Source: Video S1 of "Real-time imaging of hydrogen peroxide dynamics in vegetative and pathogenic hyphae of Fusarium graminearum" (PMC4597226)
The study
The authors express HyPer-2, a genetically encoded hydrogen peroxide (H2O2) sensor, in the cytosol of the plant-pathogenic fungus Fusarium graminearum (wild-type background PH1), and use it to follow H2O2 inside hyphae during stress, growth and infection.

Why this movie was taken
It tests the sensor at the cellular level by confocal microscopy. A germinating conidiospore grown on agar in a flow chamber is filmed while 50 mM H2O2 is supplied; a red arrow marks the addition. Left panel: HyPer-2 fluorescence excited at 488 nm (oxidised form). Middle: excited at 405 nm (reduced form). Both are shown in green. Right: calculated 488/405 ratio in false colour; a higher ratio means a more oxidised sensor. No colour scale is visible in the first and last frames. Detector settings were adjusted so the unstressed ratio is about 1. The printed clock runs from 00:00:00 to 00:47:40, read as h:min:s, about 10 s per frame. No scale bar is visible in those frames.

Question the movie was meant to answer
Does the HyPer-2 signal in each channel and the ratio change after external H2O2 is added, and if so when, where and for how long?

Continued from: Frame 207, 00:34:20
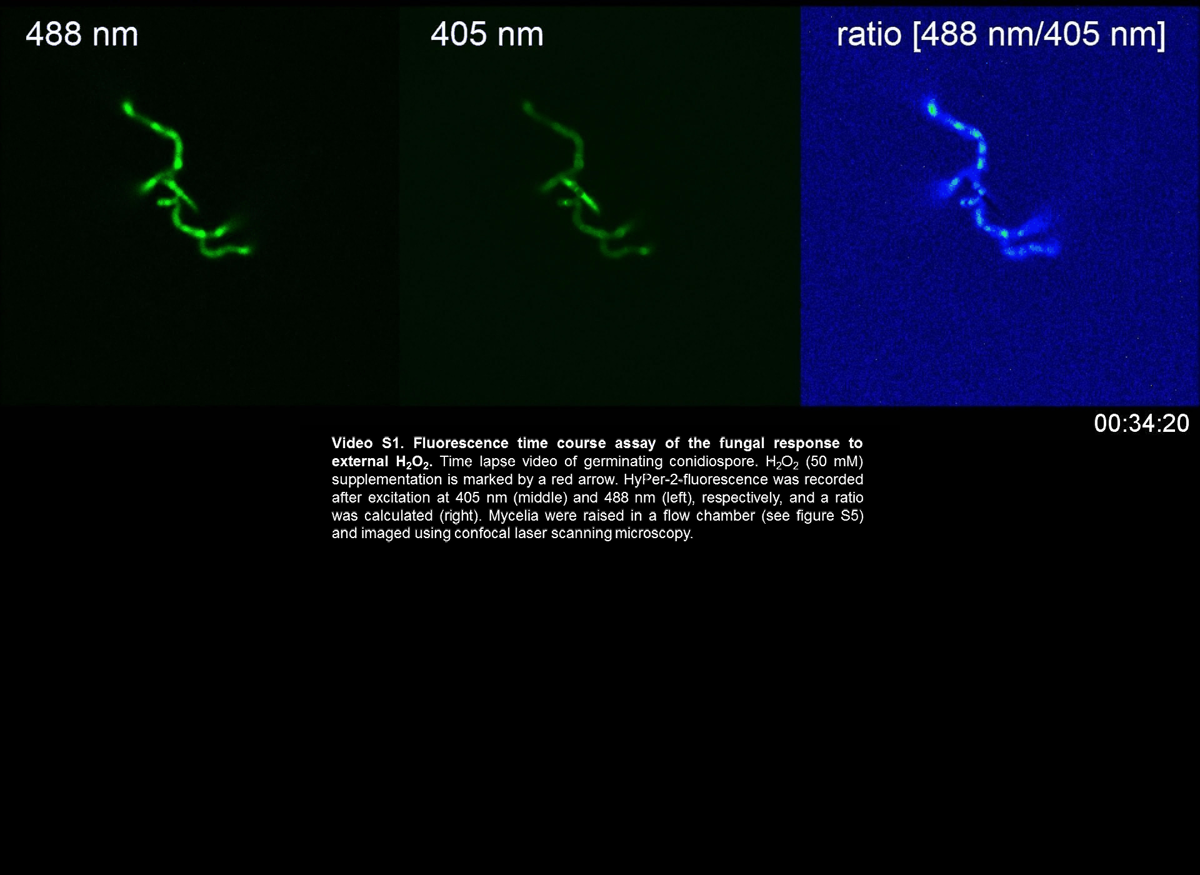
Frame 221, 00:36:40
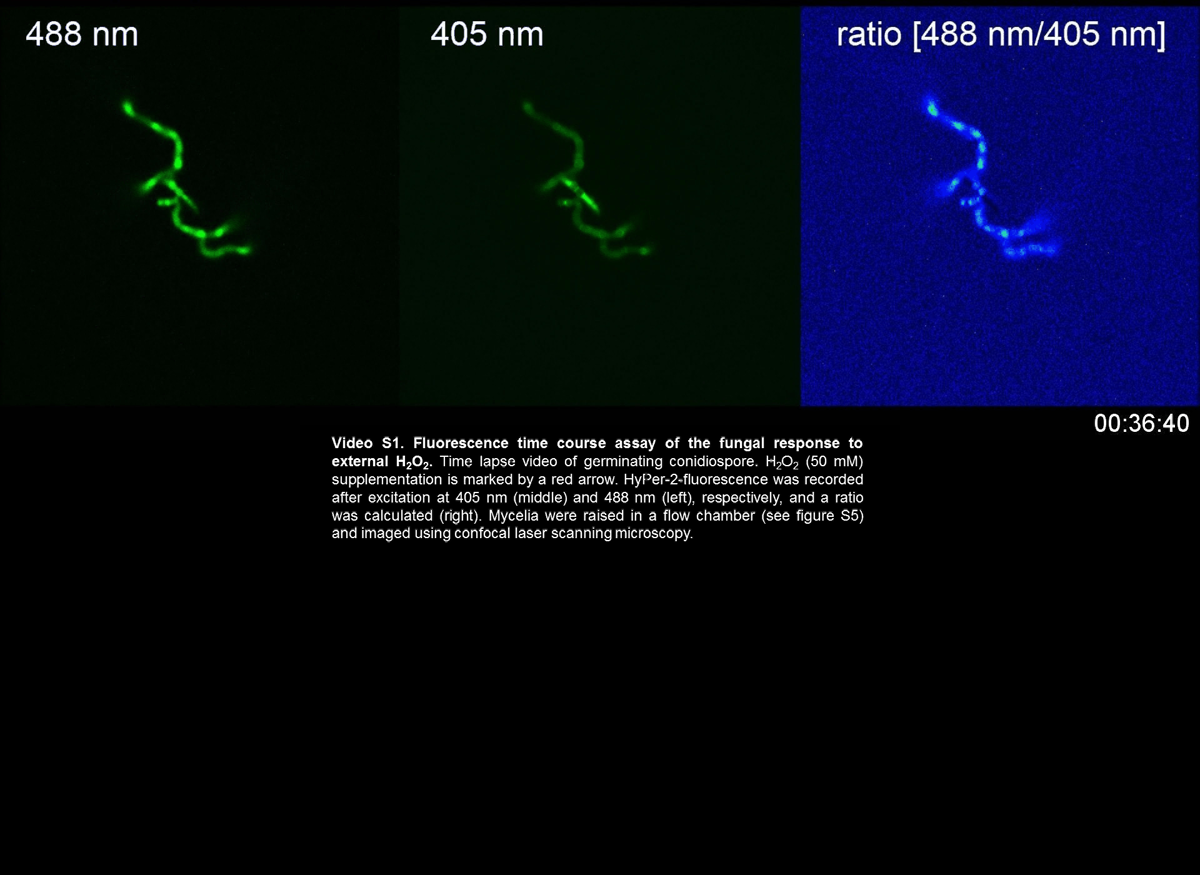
The hyphae decline further but are still at about 2.1 times their resting ratio 33 minutes after the arrow, so roughly a fifth of the total rise has been lost since the peak. Over these 140 seconds HyPer-2's 488 nm signal falls by about 4%, the 405 nm signal by about 1.5% and the ratio by 2%, in the longest tube and the side branches as well as in the lower ones.

This bears on the pH alternative. In malaria parasites, H2O2 lowers ATP, inhibits a proton pump and acidifies the cytosol, and oxidants also inhibit the vacuolar-type pump of the fungus *Neurospora* (PMC3594203). If *Fusarium* reacts similarly, acidification would lower this ratio, so it could contribute to the decline, while lasting alkalinisation becomes a less likely cause of the raised level that remains. Only a pH control could settle it. The pointed conidial cell stays low in ratio, no tip visibly advances, and the tubes retain most of their cytosolic sensor.

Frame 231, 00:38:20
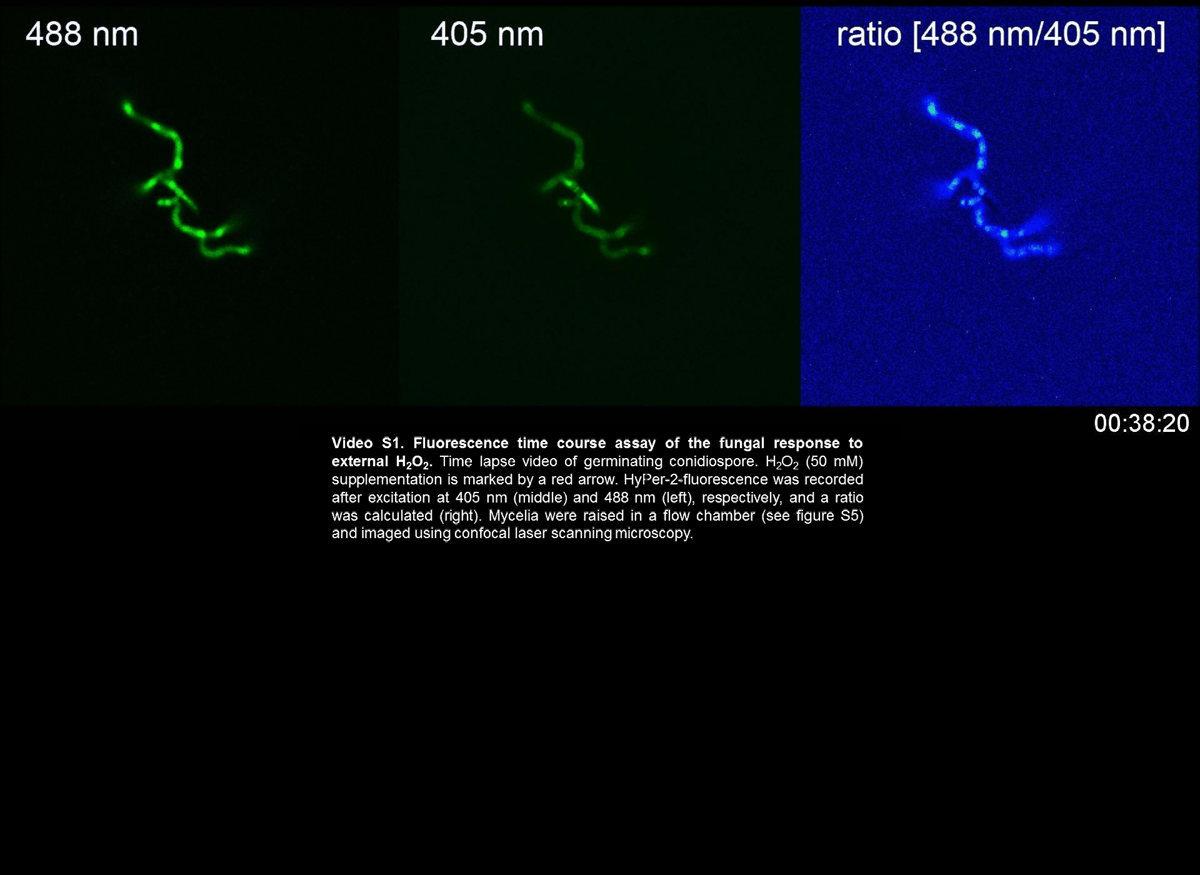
The hyphae continue to lose oxidised HyPer-2 signal almost 35 minutes after the arrow. The ratio falls by nearly 2% in these 100 seconds, to about 2.1 times its resting value, with the 488 nm signal down by about 3% and the 405 nm signal by about 1%. The curved base of the lowest tube dims at 488 nm like the other tubes, so no local focus shift or movement of vacuoles is needed to explain it.

The 405 nm signal is informative. While the sensor oxidised, 405 nm fell as 488 nm rose; simple re-reduction would reverse both. Instead 405 nm still declines slightly, so either part of the sensor's total fluorescence is being lost while the rest is partly re-reduced, or the oxidised form alone is bleaching. The first would mean real partial recovery, the second would not. The pointed conidial cell stays low in ratio, no tip visibly advances, and the tubes show no sudden loss of sensor.

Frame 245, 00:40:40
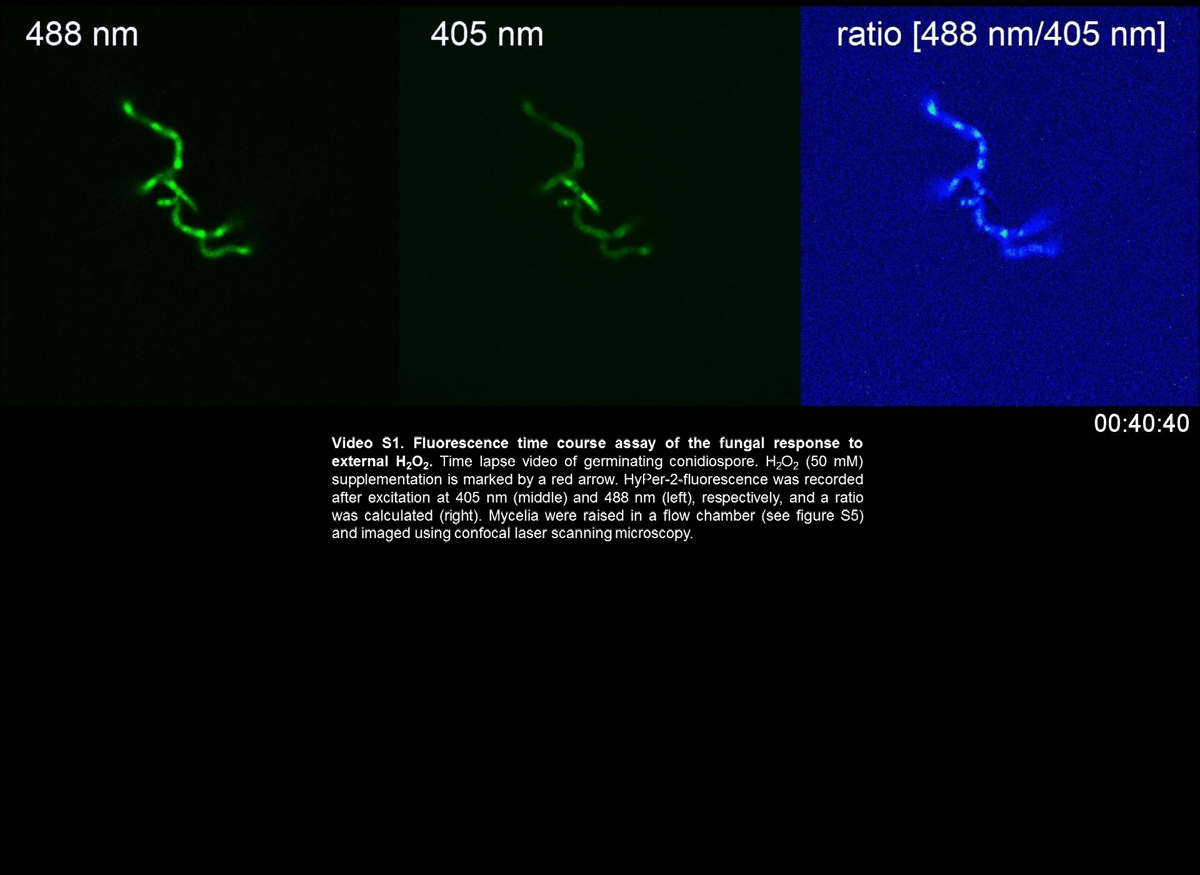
The hyphae keep declining slowly and stand at about twice their resting ratio 37 minutes after the arrow. Over these 140 seconds HyPer-2's ratio falls by about 3% and its 488 nm signal by about 4%, while the 405 nm signal is almost level. The longest tube, the side branches and the lowest tube all take part; brief differences at the lower branch point are flicker on top of this trend.

So small a germling could probably not deplete 50 mM H2O2 in the surrounding medium, even with active catalases and peroxidases, especially if the flow chamber keeps renewing it. If the decline is true re-reduction, it therefore more likely reflects stronger removal inside the cells, reduced entry across the membrane, or an external supply that has itself dropped, than clearance of the bath. The movie reports none of these directly. The pointed conidial cell stays low in ratio, no tip visibly advances, and the tubes retain cytosolic sensor.

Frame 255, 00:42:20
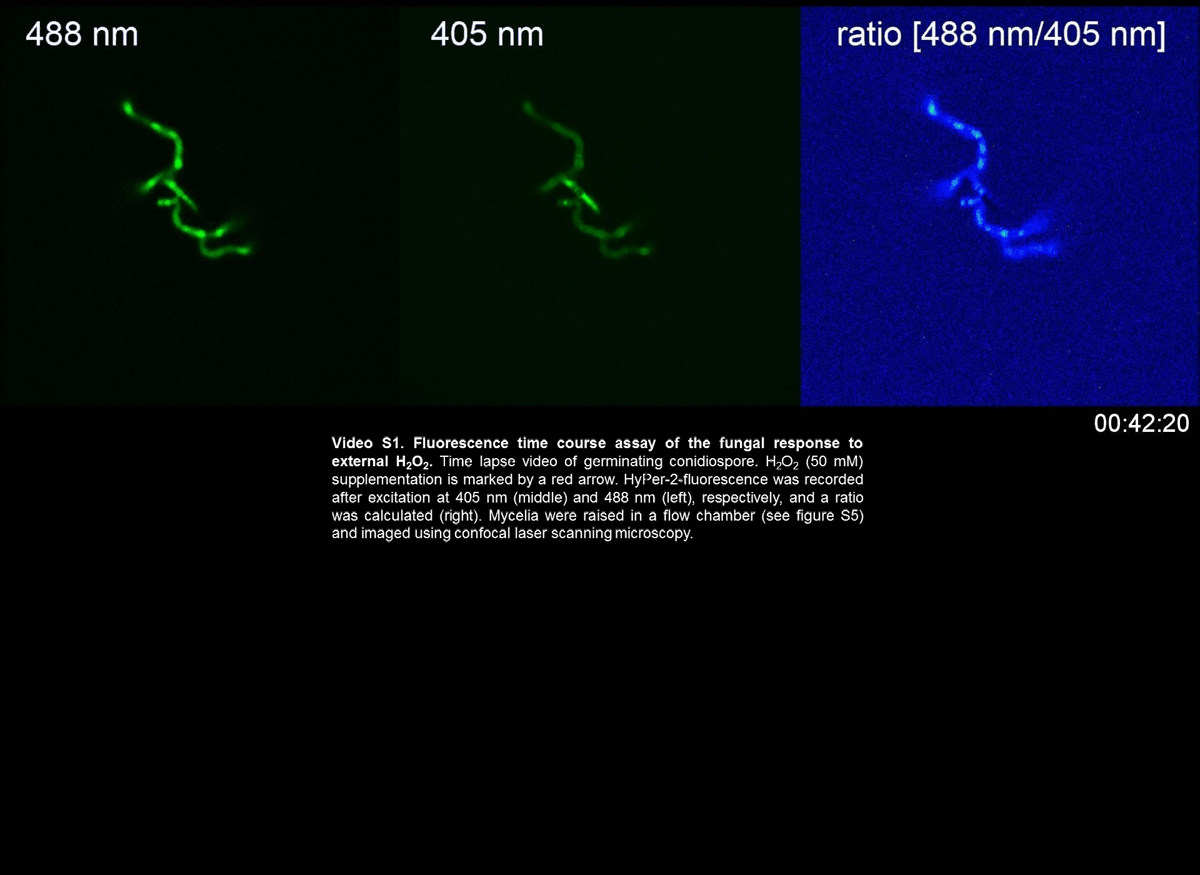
The hyphae continue downward almost 39 minutes after the arrow, with HyPer-2's ratio just below twice its resting value. In these 100 seconds the ratio falls by nearly 3% and the 488 nm signal by nearly 4%, while the 405 nm signal slips by about 1%. The high-ratio patches fade in place throughout the tubes, and the lowest tube's look smoother because they have dropped toward the level of the cytosol around them.

The course is now a rise of about 20 minutes, a short peak near 00:24:30 and a slow fall of some 18 minutes. A brief pulse of H2O2 that the cells cleared would probably have given a faster fall, so oxidant is probably still present, with its effect weakening slowly. A sensor locked at saturation would not show a falling ratio unless its oxidised form were bleached or damaged. Washing out the H2O2 and watching for re-reduction would separate these possibilities. The pointed conidial cell stays low in ratio, and no tip visibly advances.

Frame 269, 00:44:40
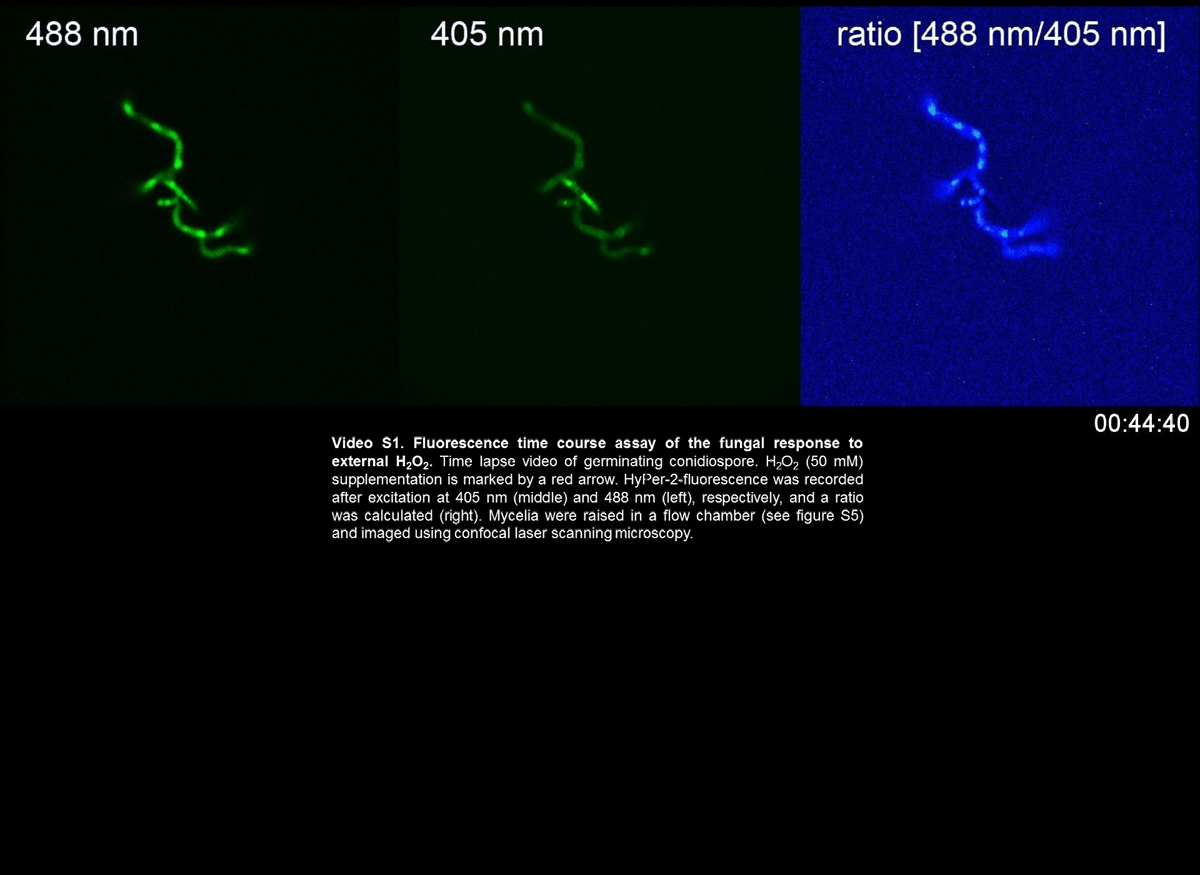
The hyphae have lost about a third of their ratio rise 41 minutes after the arrow. Over these 140 seconds HyPer-2's ratio falls by about 3%, to 1.9 times its resting value, with the 488 nm signal down by almost 5% and the 405 nm signal by less than 2%. The decline runs through the longest tube, the side branches, the lower branch point and the lowest tube.

A high dose can also inactivate thiol proteins. In fission yeast, H2O2 that overwhelms the cell's buffering hyperoxidises and inactivates a peroxiredoxin, freeing thioredoxin for repair (PMC4891068); thioredoxin released in this way could help reduce other targets, perhaps this sensor. Conversely, purified HyPer-type sensors lost ratio on long exposure to strong redox-active compounds, which was attributed to overoxidation (PMC5378400), so the falling ratio need not mean less H2O2. Retained cytosolic sensor still argues against lysis, but arrested or dying cells with intact membranes could look the same. The pointed conidial cell stays low in ratio, and no tip visibly advances.

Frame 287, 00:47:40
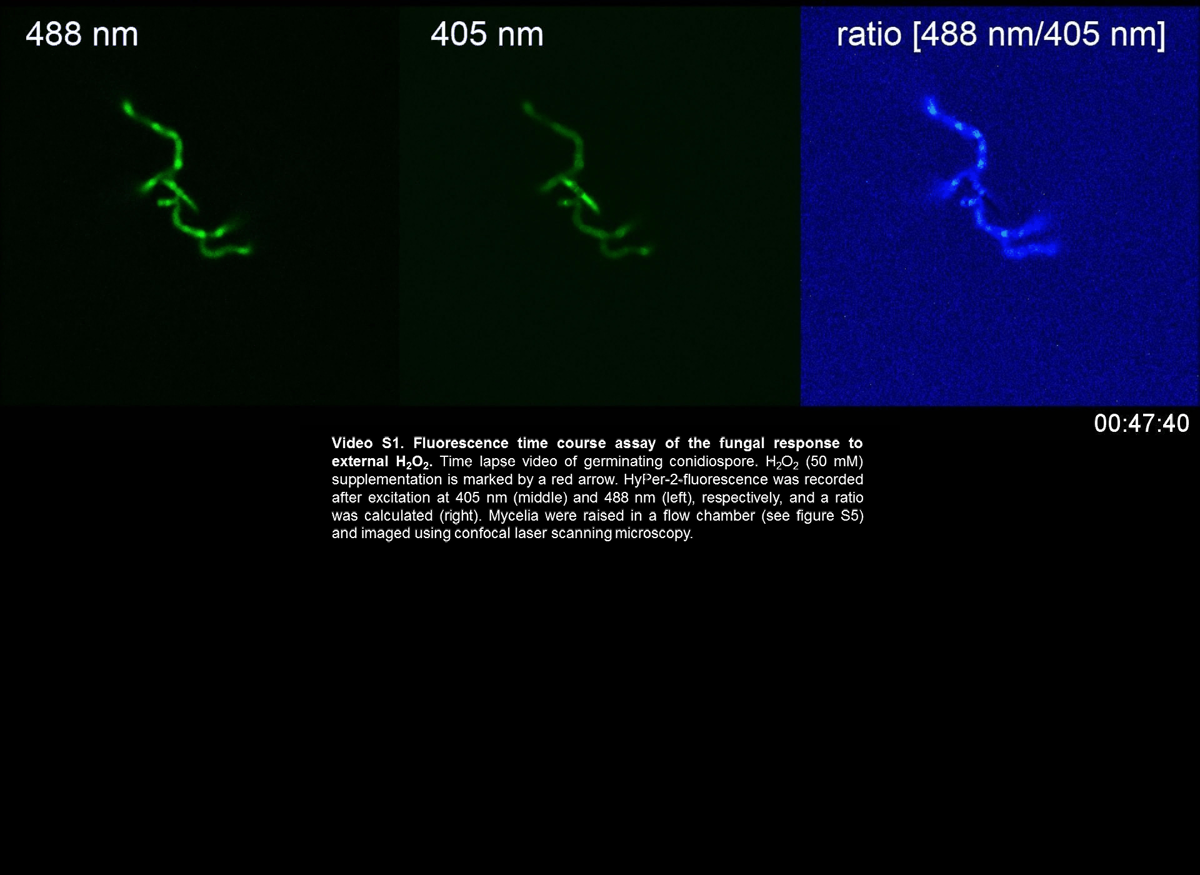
The hyphae end the movie partly recovered in ratio but still oxidised 44 minutes after the arrow. Over these three minutes HyPer-2's ratio falls by another 5%, to about 1.8 times its resting value, and the 488 nm signal by about 6%, while the 405 nm signal is almost level. The fall is shared by every tube.

Over the whole movie, the cytosol moved from a reduced state through about 20 minutes of oxidation, fastest from about 00:12 to 00:18, to a short peak of roughly 2.4 times the resting ratio near 00:24:30, and then through 23 minutes of slow decline that removed about 40% of the rise. The rise came from a roughly 1.7-fold gain at 488 nm together with a loss of about a quarter at 405 nm. The decline came from 488 nm, which lost about four fifths of its gain, while 405 nm never returned, so true re-reduction is mixed with loss of sensor fluorescence or damage to the oxidised form. All germ tubes responded within about two minutes of one another; the pointed conidial cell hardly responded. Slow H2O2 delivery, then better removal or falling supply, could explain this course, but a pH contribution remains untested. With no visible tip advance even before the arrow, the movie cannot show whether H2O2 stopped growth.

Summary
HyPer-2 reports the balance between H2O2 reaching the hyphal cytosol and its removal by catalases, peroxidases and thiol systems, which also reduce the sensor. Before the arrow at 00:03:40, the germ tubes kept a low ratio with only a slight upward drift from fading 405 nm signal. They then oxidised gradually: little beyond drift until about 00:08, fastest from about 00:12 to 00:18, and a short peak near 00:24:30 at roughly 2.4 times the resting ratio. The 488 nm signal rose about 1.7-fold and the 405 nm signal lost about a quarter, the opposite changes expected for sensor conversion. Slow H2O2 delivery and initial scavenging probably explain the gradual rise.

From about 00:26 the ratio fell slowly in every tube and ended about 1.8 times its resting value, having lost some 40% of its rise. The 488 nm signal lost about four fifths of its gain, but 405 nm never returned. Partial recovery is therefore probably mixed with bleaching or sensor loss; acidification or damage to the oxidised sensor could add to it. No tip visibly advanced in the focal plane, even before H2O2.

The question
Yes: both channels and the ratio change after external H2O2. 488 nm rises and later falls back, 405 nm falls throughout, and the ratio rises, peaks about 21 minutes after the arrow and partly declines. All germ tubes respond, by about 2.1- to 2.6-fold; the tip of the longest tube leads, and the others follow within about two minutes. The pointed cell of the presumed conidium hardly responds, while the cell at its other end rises to about 1.7 times its resting ratio. The response outlasts the movie, so its full duration is unknown. Some bright 488 nm spots reach the display limit, so their rise is a minimum. Without a pH control, the movie cannot prove that H2O2 alone drives the ratio.

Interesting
1. The ratio declines for over 20 minutes without any marked washout. I am confident of the decline: it occurs in all tubes, sharp and blurred, while the pointed conidial cell stays nearly constant, so illumination or focus is not the cause. The cause is uncertain. The cells may be adapting, for example through Fgap1-dependent catalase genes (PMC3861502), but 405 nm should then return. An unstressed hypha in the study's tip-growth film shows no such fall in ratio over 29 minutes, though it was imaged less often and had no oxidised sensor to bleach. Repeating the film with fewer exposures, washing out H2O2, adding a pH-only sensor (SypHer) and testing catalase or Fgap1 mutants would help.

2. The pointed conidial cell stays strong at 405 nm and low in ratio beside oxidised tubes. It may be protected by its wall or scavengers, or dominated by autofluorescence. The difference is clear, its meaning uncertain. Sensor-free spores and a full-oxidation and reduction calibration would separate these.

3. High-ratio patches stay in place and match spots bright at 488 nm from rest to the end. They may be sensor-rich cytosol between vacuoles, nuclei containing sensor, or local redox differences. I am confident of their position, not their identity. Vacuole and nuclear markers, with background-corrected ratios, would test this.

